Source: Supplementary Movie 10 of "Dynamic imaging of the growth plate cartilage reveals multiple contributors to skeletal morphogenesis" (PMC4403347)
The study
The authors keep embryonic bird metacarpals (the cartilage templates of long bones in the forelimb) alive in organ culture, film them under the microscope and track single cells of the proliferative zone in 3D, to test which cell behaviours contribute to elongation of the cartilage. Most of the work is in chick; quail is used to check whether the behaviour is shared.

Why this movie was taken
It is the quail set for the analysis of cell division. The metacarpal is from a transgenic quail in which all cells express H2B-mCherry (red, marks nuclei). Green spots are not a fluorescent signal: they are markers added by tracking software to the cells chosen as dividing cells and to their daughters. No treatment is mentioned. One-photon excitation at 561 nm, optical sections every 1 µm, usable depth about 80 µm. Single panel, 17 frames; the printed clock runs from 0:00:00 to 17:08:21 (h:min:s), about 1 h per frame. Scale bar 15 µm. The direction of the bone's long axis is not labelled in the frames.

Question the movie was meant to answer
How often and in what orientation do these cells divide, and do the two daughters change their position relative to each other afterwards?

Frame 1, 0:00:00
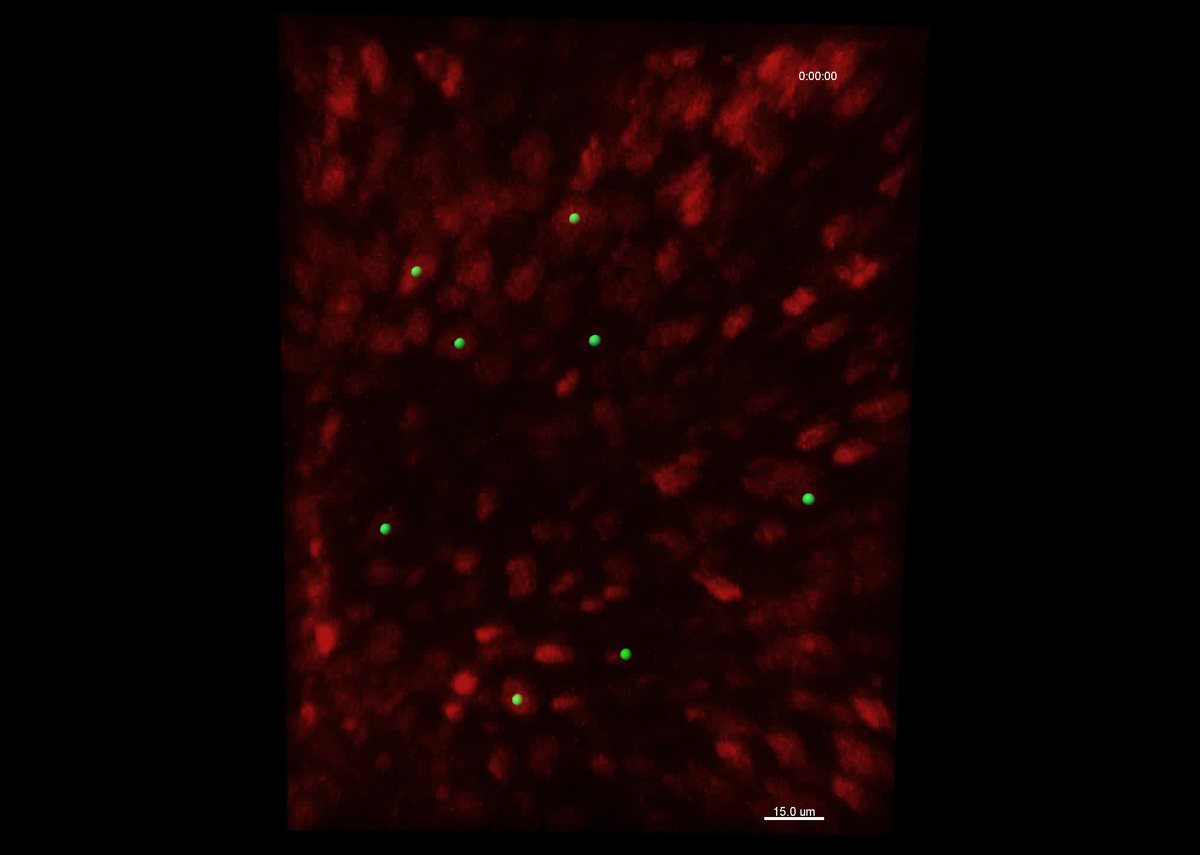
The proliferative zone of this quail metacarpal is built of chondrocytes embedded in a matrix they secrete, known from other work to be rich in collagen II and aggrecan. H2B-mCherry reports only their chromatin, so the dark spaces between nuclei hold both unlabelled cytoplasm and matrix. The template lengthens as cells divide, deposit matrix and later enlarge. In chick growth plates, chondrocytes divide with their daughters side by side across the long axis, and adhering sisters can then pivot around each other until they stack along it [PMC5634781]. The tracking will test how often these quail cells divide, in what orientation, and whether sisters then shift around each other.

At the start, the tissue looks like a largely interphase population. Most nuclei are single, oval to elongated and diffusely labelled, with no clear metaphase plate or separating anaphase pair. Neighbouring nuclei often share a tilt, especially along one flank, suggesting local alignment of flattened cells. A wider view of the same explant (Supplementary Movie 7) shows which way the shaft runs, and this flank's nuclei lie obliquely to it, not simply crosswise. Eight cells are marked, each with one spot, so these are probably mothers before division. Several lie over very faint nuclei, probably deeper in the tissue, so dimness cannot be read as low histone content.

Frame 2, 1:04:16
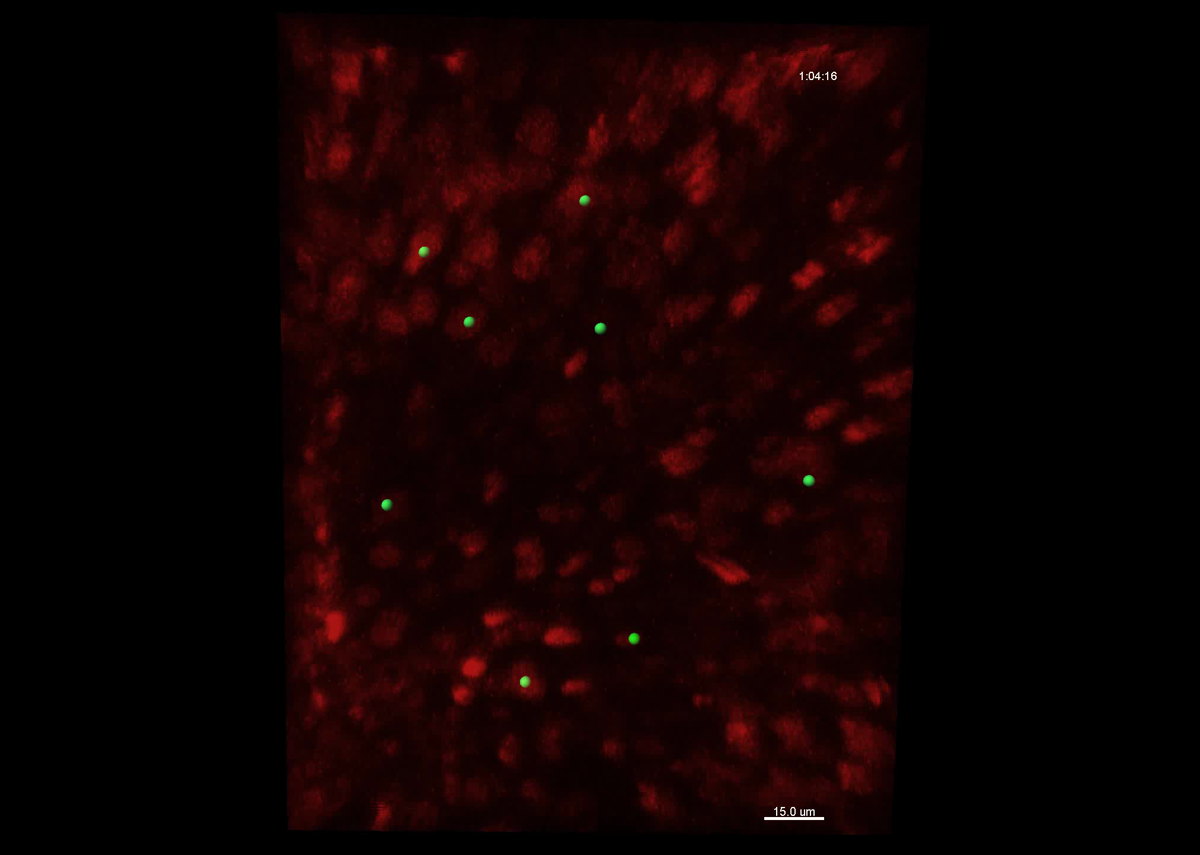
The marked chondrocytes have not visibly divided in this first hour: all eight still carry a single spot, and no clear metaphase plate or separating anaphase pair appears. That fits interphase mothers, although avian mitosis usually takes about an hour or less, so hourly sampling could miss its intermediate stages elsewhere in the tissue.

What does change is the position of the whole tissue. Marked and unmarked nuclei travel about 4–6 µm in nearly the same direction, keeping most of their neighbours and tilts. Chondrocytes locked in stiff matrix could not plausibly crawl in unison, so this is probably the explant shifting or being pushed by growth beyond the imaged region. Nuclei toward the leading end move slightly farther than those at the trailing end, which might reflect local expansion, but a small tilt of the explant would look similar. Sister rearrangements must therefore be judged relative to neighbouring cells.

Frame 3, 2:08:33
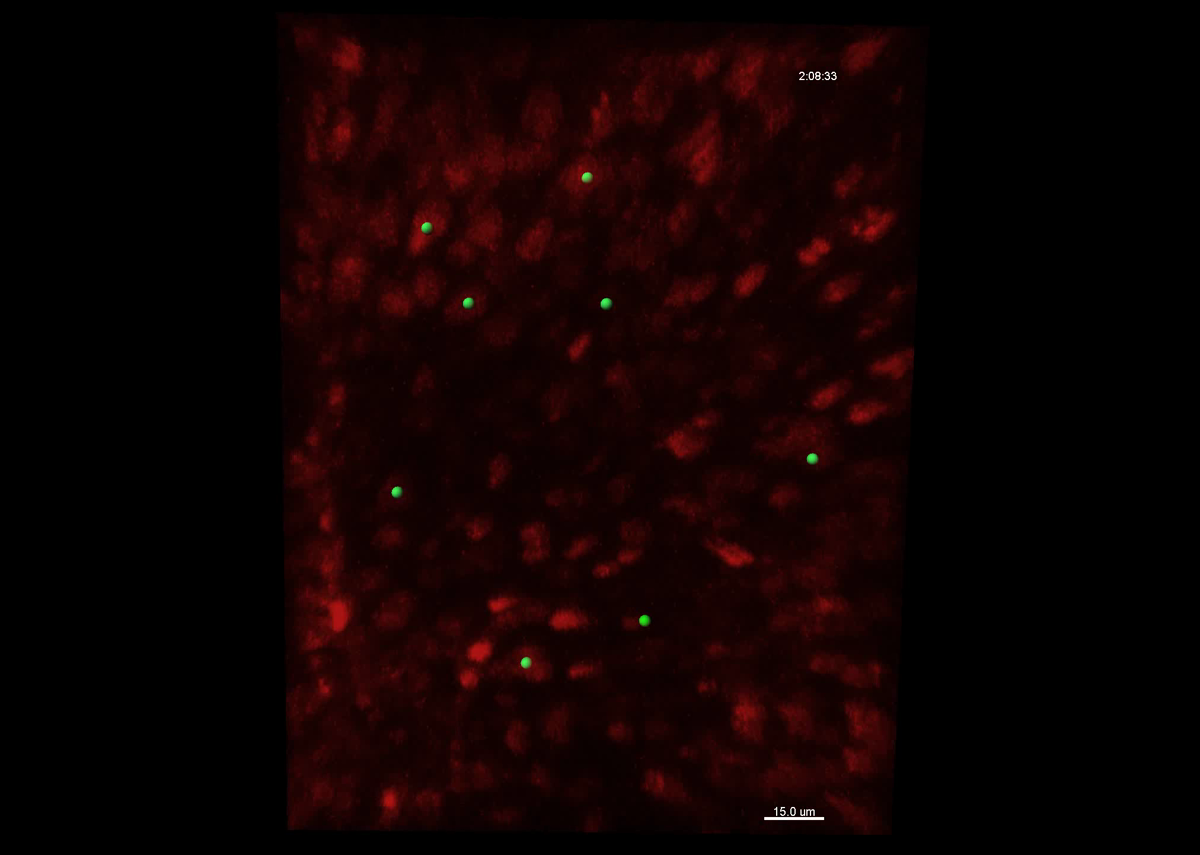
The chondrocytes pass a second hour without a visible division among the marked cells: each of the eight keeps a single spot, and none of their nuclei has condensed into a plate or split. If these are mothers awaiting division, they are probably still in interphase. One unmarked nucleus on the aligned flank has a waist and two lobes, like a late division figure. It already looked partly notched an hour ago and its lobes have not clearly separated, so a lobed nucleus or two overlapping cells is more likely.

The tissue again moves as a block, about 3–6 µm in the same direction, with neighbours and tilts preserved. Nuclei at the leading end again travel 1–2 µm farther, which makes progressive stretching or tilting likelier than a one-off jolt but cannot separate growth from explant movement. Two marked cells shift 1–2 µm relative to their neighbours, too little to distinguish from marker placement.

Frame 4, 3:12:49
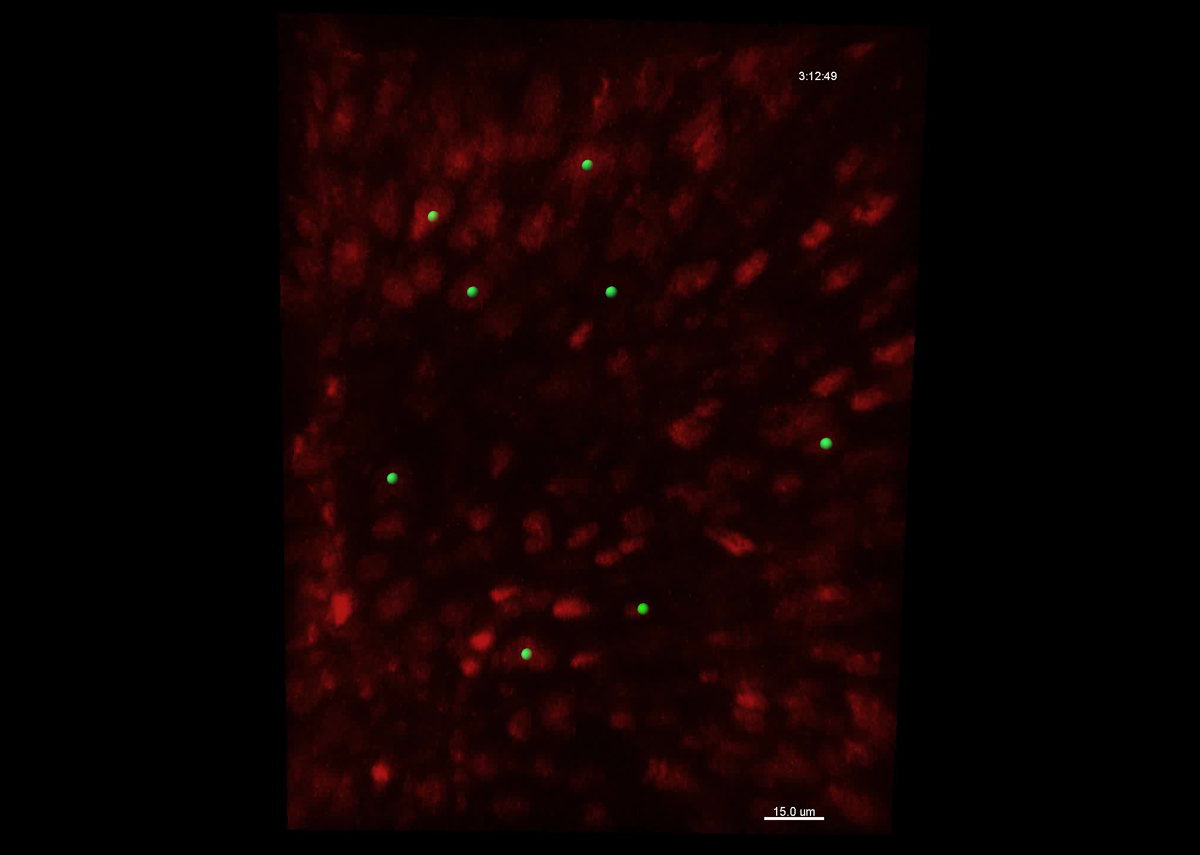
The marked chondrocytes complete a third hour with no sign of mitosis: all eight still carry one spot, and none of the nuclei visible beneath them has condensed or split. The two-lobed nucleus on the aligned flank keeps its waist, with the lobes still about 4 µm apart as they were at the start. A separating anaphase pair would have moved apart well within three hours, so this weakens the division reading and favours a folded nucleus or two closely packed cells.

The tissue keeps moving as a block, mostly 2–4 µm in the same direction. The extra travel at the leading end shrinks to roughly half a micrometre, so any stretching is not steady from hour to hour. The marked cell nearest the aligned flank differs, shifting about 2–3 µm sideways relative to adjacent nuclei. Its faint nucleus makes the marker hard to place, so this could be tracking error or a small local displacement. With no daughters yet, it says nothing about sister rearrangement.

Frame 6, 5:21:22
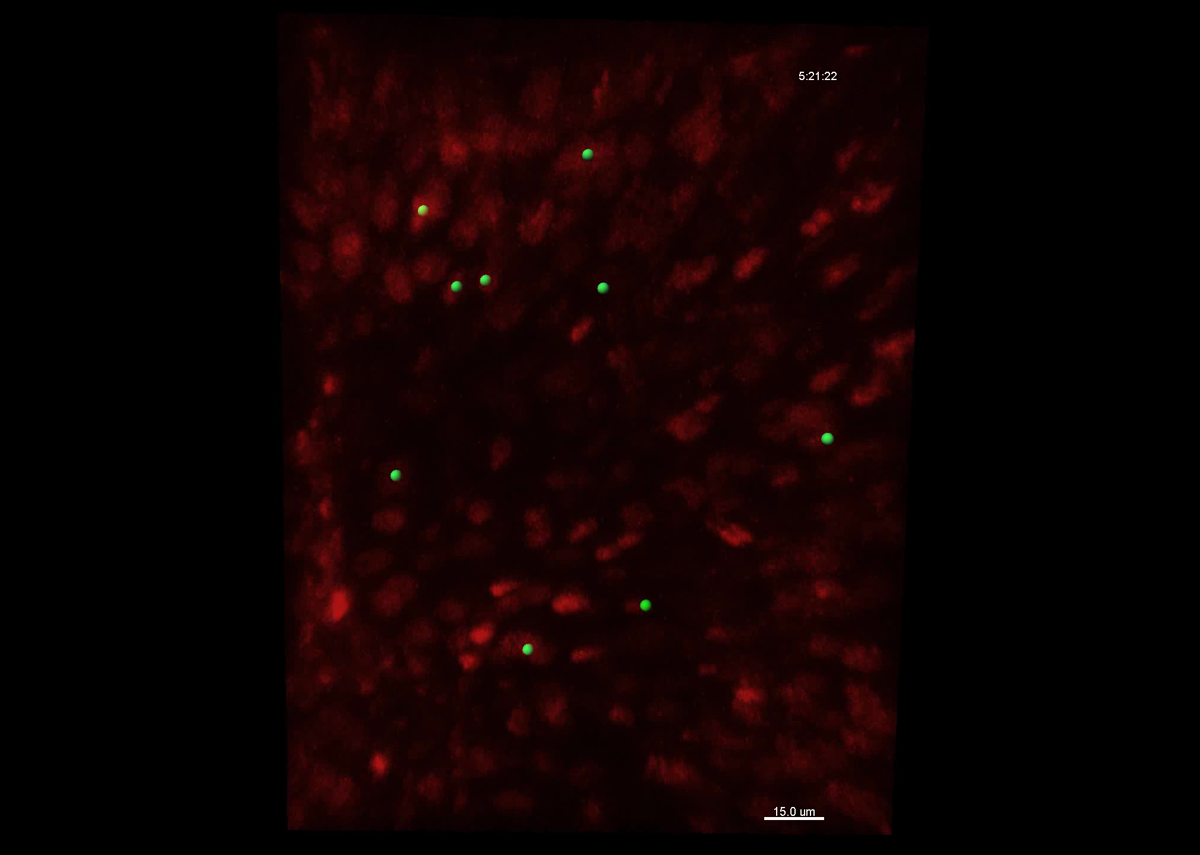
One marked chondrocyte has now divided, the first division the tracking records here. It still carried one spot over a single rounded nucleus at 4:17, but by 5:21 two spots sit about 7 µm apart in projection, on either side of the mother's former position. Each lies on a narrow chromatin mass drawn out across the line between them, as expected of late anaphase or telophase. Metaphase was not caught, so mitosis probably ran largely within the hour. A spindle must have carried the two chromatid sets apart; whether cytokinesis is finished cannot be seen, because H2B-mCherry does not mark membrane. The sisters lie side by side, within about 15° of straight across the shaft as its direction is shown by the wider view of the same explant (Supplementary Movie 7), so this is a transverse division in projection, with any depth offset hidden. This arrangement is the baseline for judging later rearrangement.

The other seven marked cells remain undivided, so the divisions are not synchronous. The tissue's common drift has slowed to roughly 1–3 µm over two hours, making the sisters easier to follow against their neighbours.

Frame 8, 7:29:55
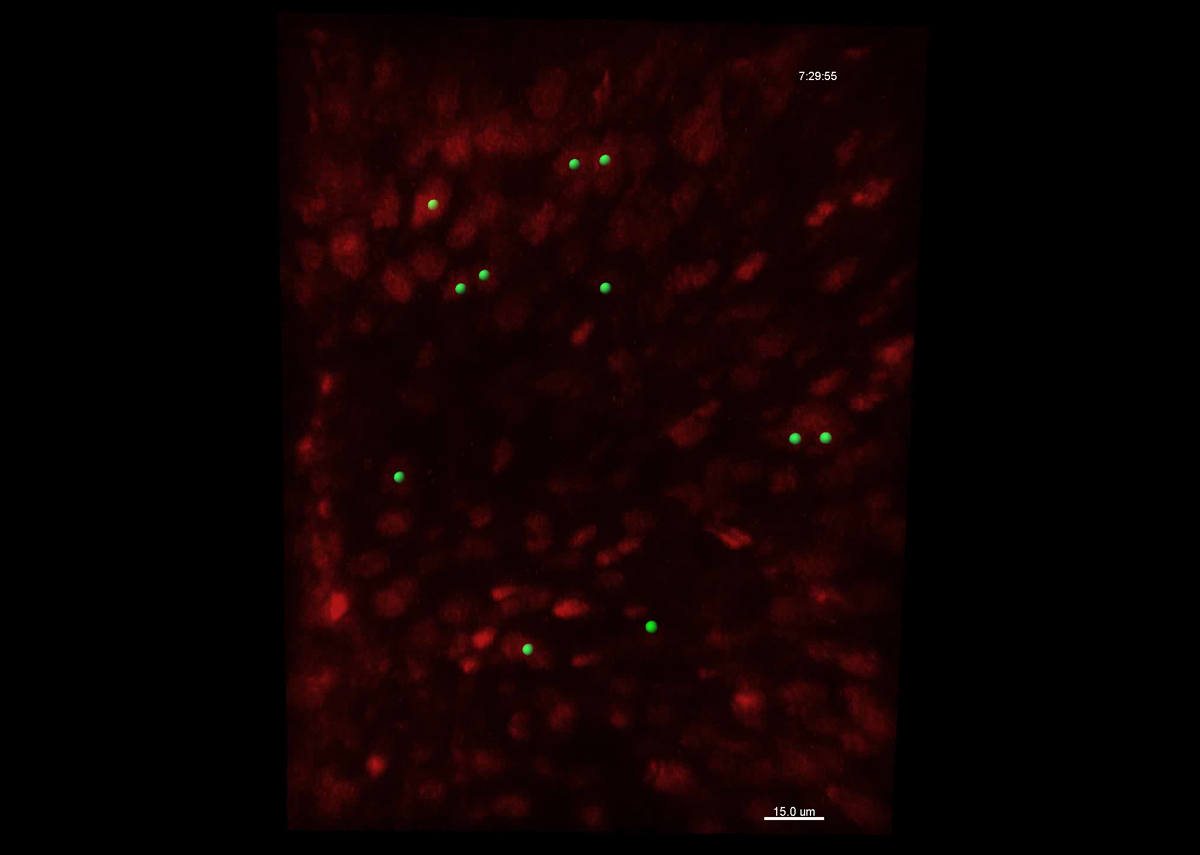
Two more marked chondrocytes have divided, bringing the tally to three of eight at different times, so these cells enter mitosis asynchronously. The cell near the aligned flank has two daughters by 6:25; the one in the upper tissue has two by 7:29. Neither plate nor separating chromatids are caught. All three sister pairs start about 7–8.5 µm apart and lie side by side in broadly the same direction, suggesting a shared bias in spindle orientation, though three pairs are few and depth is hidden.

The earliest sisters barely change through 6:25, then the line between their markers turns about 15° by 7:29. Their chromatin does not turn with it: the two masses keep a nearly level arrangement. The flank sisters' markers turn nearly 20° the opposite way over that hour, while neighbours hardly move, but their chromatin merges with a broader nucleus beside them. Marker placement is therefore the likelier cause, and no rearrangement is shown yet.

One undivided cell's marker jumps about 6–7 µm away from a faint nucleus that stays put, which is more likely reassignment to another nucleus than migration through matrix.

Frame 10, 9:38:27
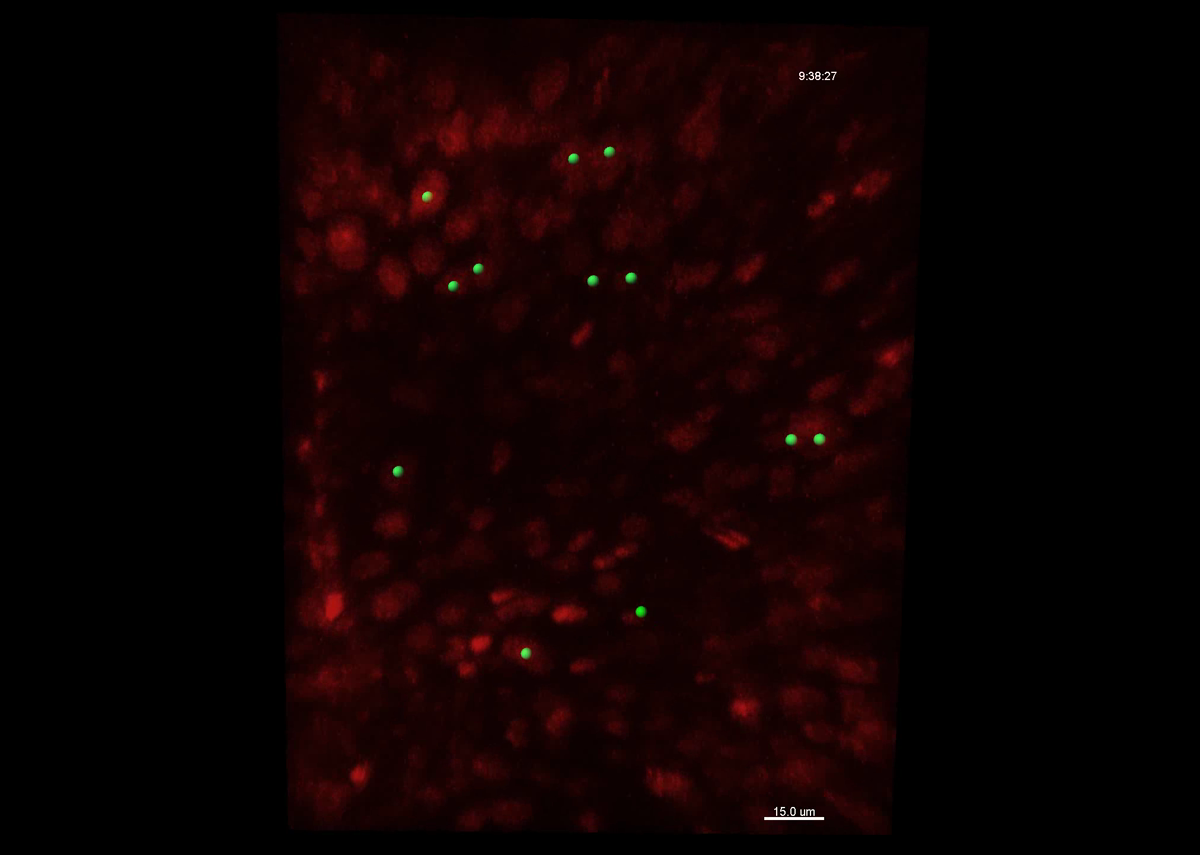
Chondrocyte division continues out of step: a fourth marked cell, near the two earlier pairs in the upper tissue, has two daughters by 8:34, while the other four remain single. Half the marked cells have now divided, but they were chosen as dividers, so this is not the tissue's division rate. These sisters also start side by side, about 8 µm apart and broadly parallel to the other pairs, which strengthens the case for a shared spindle bias. Their markers reach 9–10 µm by 9:38, as do the upper sisters'. New matrix or spreading of the daughter cells could produce this separation, though marker error could account for much of it.

No pair yet shows sustained rotation. The flank sisters turn nearly 20° by 8:34, then turn back; the earliest pair's marker angle also wavers. The undivided cell's marker returns to its first nucleus, leaving unsettled which of two neighbouring nuclei is the future mother.

The tissue itself stretches. Its common drift has almost stopped, yet nuclei at the leading end still advance about 1 µm in two hours while those at the trailing end slip back by about as much. A moving explant would carry both ends the same way, so this favours lengthening along the drift direction, although a change of tilt would also spread the ends apart.

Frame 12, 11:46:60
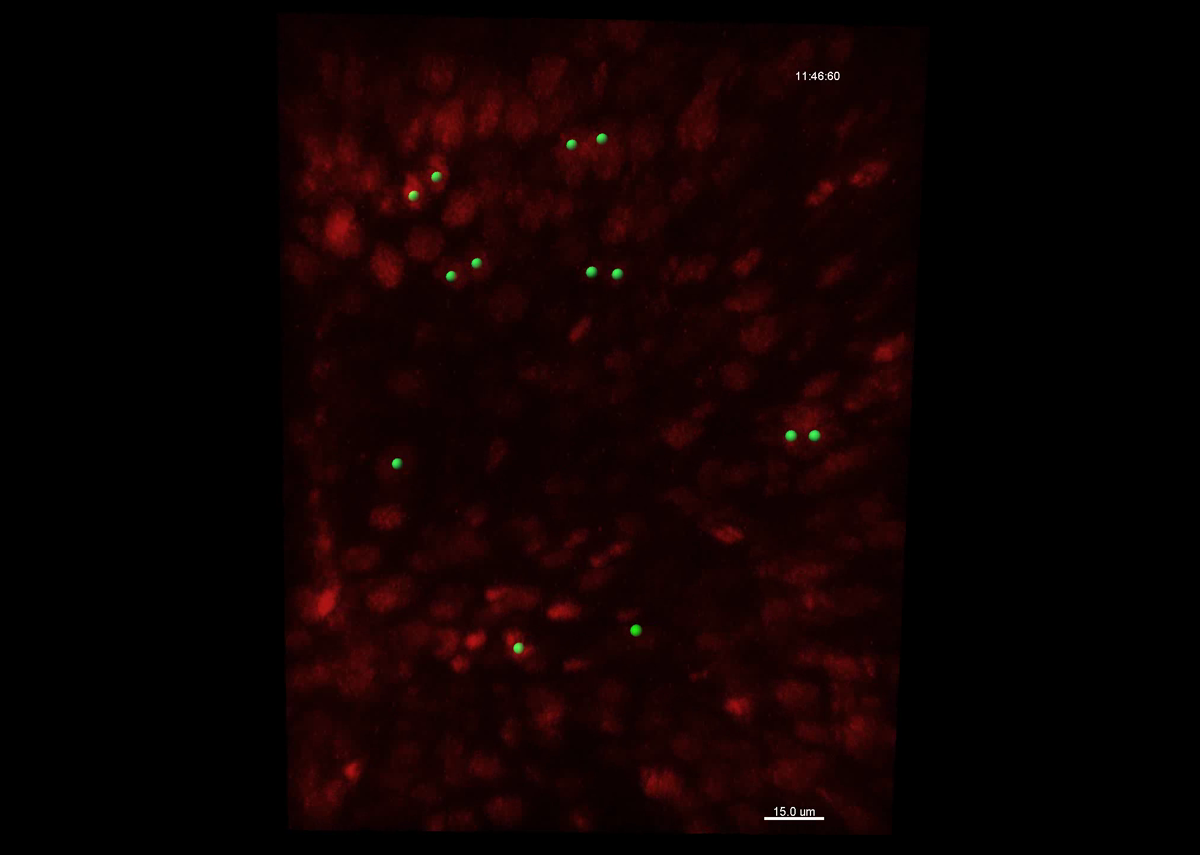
A fifth marked chondrocyte divides, giving the clearest view of mitosis so far. Its large, bright nucleus is still whole at 10:43, which would suit G2. By 11:47 two narrow chromatin masses lie about 7–8 µm apart, each elongated roughly across the line joining them, as expected for chromatid sets in late anaphase or telophase. This pair is tilted about 40°, more than most others, so any shared spindle bias is loose. The spindle also ran about 20° off the long axis of the mother's nucleus.

The undivided cell among the lower cluster has entered mitosis: its broad, dim nucleus shrinks by about a third and brightens by as much into a short, dense bar, which fits prometaphase or metaphase. The other undivided cell's marker drops again onto a larger, dimmer nucleus beside the first one and stays there, so the tracking may now be following a different cell.

Older sisters still show no sustained rotation; one pair's marker angle falls to about 12° and then returns to nearly 30°. My earlier suggestion that matrix deposition or spreading was separating sisters now looks weak, because the two pairs that had reached 9–10 µm return to about 6.5–7.5 µm. Sisters moving into different depths would also shorten this projected distance, but tracking error could do the same.

